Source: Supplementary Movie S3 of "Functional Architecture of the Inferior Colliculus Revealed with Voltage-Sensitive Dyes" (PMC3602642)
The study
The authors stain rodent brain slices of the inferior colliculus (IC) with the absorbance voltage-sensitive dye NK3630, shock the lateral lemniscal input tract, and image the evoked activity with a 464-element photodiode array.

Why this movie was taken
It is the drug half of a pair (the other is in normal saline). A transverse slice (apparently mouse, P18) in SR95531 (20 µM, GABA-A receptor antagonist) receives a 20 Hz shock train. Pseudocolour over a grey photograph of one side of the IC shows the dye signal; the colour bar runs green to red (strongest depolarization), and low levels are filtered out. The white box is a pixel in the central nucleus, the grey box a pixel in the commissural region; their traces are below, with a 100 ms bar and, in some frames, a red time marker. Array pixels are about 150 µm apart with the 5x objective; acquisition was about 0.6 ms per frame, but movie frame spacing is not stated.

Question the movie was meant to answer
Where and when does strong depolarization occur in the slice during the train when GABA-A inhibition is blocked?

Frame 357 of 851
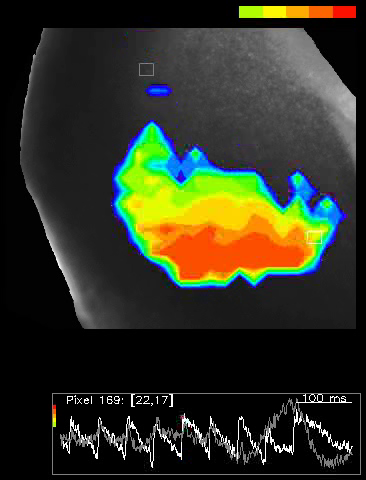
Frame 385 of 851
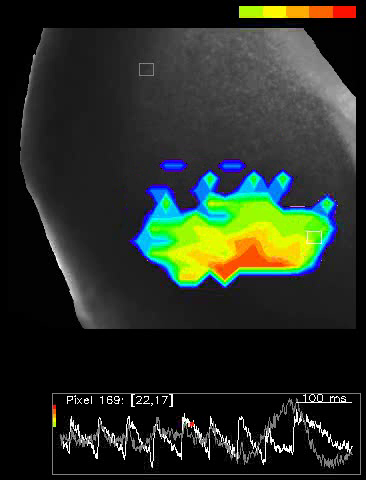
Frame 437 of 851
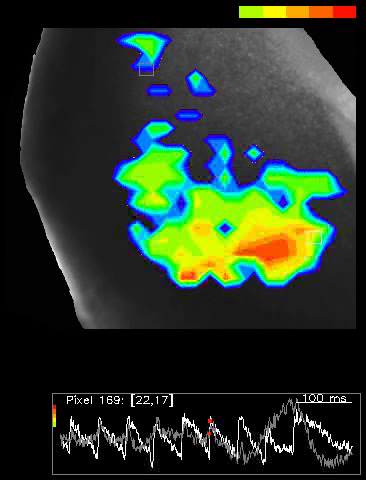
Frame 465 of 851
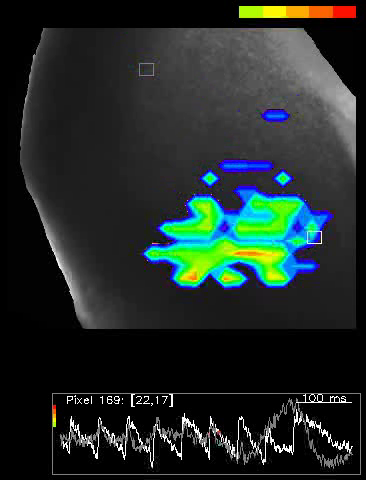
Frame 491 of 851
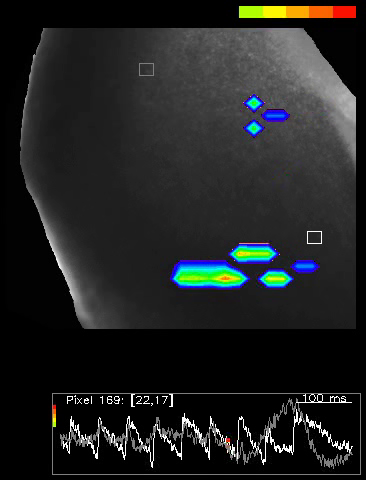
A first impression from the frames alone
Central responses alternate large and small from shock to shock, with growing contrast. The frames and kymograph show a pattern the notes treat piecemeal. On the sampled central line the fifth response is strong and long, the sixth weaker, the seventh strong, the eighth almost absent, and the ninth strong and the longest of all. The central nucleus trace broadly agrees: the eighth peak is clearly low, the sixth difference is milder. Volleys 1-4 show no clear alternation. This resembles a period-2 instability (response alternans). In excitable tissue in general, this arises when a large response leaves a refractory state that outlasts the stimulus interval and a small one allows recovery. With GABA-A blocked, potassium currents, GABA-B, glycine or synaptic depletion could carry that memory; this is inference. It would link the eighth failure and the exaggerated ninth response under one rule. Only about five cycles from one trial are available, and detector trouble near the fibre entry may affect later amplitudes.

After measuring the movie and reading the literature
Uneven midbrain shock responses, probably not true alternation
In one midbrain slice with inhibition blocked, the central response looks somewhat bigger to every other shock, but the striking late small-then-large pair coincides with a slow wave toward the commissure that the authors already reported, so a true alternation is not shown.

The tests that would decide alternans (other train rates, separate trials, a second drug slice, a fibre-volley record) are absent from this paper's files. What follows concerns one slice and nine displayed volleys.

With GABA-A inhibition blocked, each lemniscal shock depolarizes the central nucleus. Away from the faulty bottom detectors, integrated activity runs 1.00, 0.99, 1.23, 0.93, 1.60, 0.94, 1.09, 0.44, 3.40. A zigzag exists and starts at volley 2, not 5. Odd volleys exceed even ones in 108 of 131 central blocks over volleys 2-7, though only 76 of 131 zigzag strictly, and neighbouring blocks are not independent. With so few cycles, chance gives p = 0.10 for the odd/even difference. Contrast does not grow steadily: volley 7 barely exceeds volley 6.

The unthresholded pixel trace is soberer. Its steps are nearly flat (36-46 display pixels) and its durations do not alternate. Volley 8 is a modestly smaller step from a low level, which the colour threshold turns into near absence. Volley 9 is longer (49 ms against 16-33 ms), not bigger.

Volleys 8 and 9 coincide with a slow wave toward the commissure. The commissural trace turns upward about 33 ms before the eighth shock, but only the last 11 ms exceeds its noise; map colour leads by about 7 ms. Tissue toward the commissure is more active at volley 8 than at any earlier one. The authors report commissural propagation between the eighth and ninth shocks, and Fig 8Ci labels the long last response 'synchronous'. I favour this single late event as the explanation of the pair, at about 65%. That the wave causes the small eighth response is inference from one event.

The milder order in volleys 2-7 stays unexplained. By eye it also appears in Fig 8B (captioned as six-trial averages), 8Ci and 9B. That argues against single-trial noise, but these are probably the same recording. Control saline and Movie 5 show no stable parity, and neither repeats the drug condition.

At the commissure the sign is opposite: the pixel's spikes are 7, 15, 12, 21, 12, 16, 12 px. The map does not hold the pattern, however, breaking at volley 6, and 0 of 17 blocks there zigzag strictly. A switch between central and commissural routing is therefore only a lead.

The paper plots all of this without describing odd/even alternation in the passages read. Other opened papers are general analogues only. The observation is partly right; the alternans interpretation is not supported.

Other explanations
1. True period-2 alternans from a recovery process, about 15%. For: same sign in 108 of 131 central blocks; by eye the pink trace in Fig 8B (caption: six-trial averages), 8Ci and 9B also zigzag. Against: few cycles, p 0.04-0.17, no steady growth, flat pixel steps and durations, strict zigzag in 76 of 131 blocks, no rate test. The figures are probably the same recording or slice, not independent repeats.
2. Random unevenness plus thresholding, about 14%. For: p values; the fixed threshold magnifies small differences (map against trace). Against: coherent spatial sign and the averaged figure traces.
3. Alternating shock or fibre volley, about 3%. Against: field artefacts look even by eye; control order is not stable. Fibre volley not shown.
4. Detector failure near the fibre entry, about 3%. Bottom rows stick on from about volley 4, but rows 160-245 zigzag without them.

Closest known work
Nearest: PMC3602642 (the source; opened). Same recording or slice; it reports the oscillatory ICC responses, prolonged last response and commissural propagation after GABA-A block. Left as new: only the odd/even order of volleys 2-7, of opposite sign toward the commissure, in one slice.
PMC5187367 (opened, passages): subharmonic responses to flicker in human EEG, explained by nonlinear population dynamics; same general idea, different system, no disinhibition.
PMC3283628 (opened, passages): epileptiform events crossing the callosum in bicuculline slices; similar spread after disinhibition; no paced alternation in the passages seen.
PMC9301083 (opened, passages): long-sound afterdischarge and facilitation in the inferior colliculus; seconds-to-minutes scale; no alternation in the passages seen.
PMC3795681 (abstract only): network spikes with adaptation in bicuculline cultures.
Ten searches found no paced alternans in the inferior colliculus; this covers openly licensed titles and abstracts only.

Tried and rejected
Single kymograph line: replaced by regional and block integrals. Alternation in pixel step or duration: rejected. Steady growth: rejected. A strict opposite alternation at the commissure: 0 of 17 blocks, rejected. My earlier eye estimate that the commissural rise precedes shock 8 by about 30 ms: narrowed to 7-11 ms for the part above noise. Control and Movie 5: no stable parity. Movie 5's displayed intervals do not match the Fig 13 caption's 20 Hz train, so its rate was not used. Figures were read by eye, not digitized (no figure files in the sandbox).

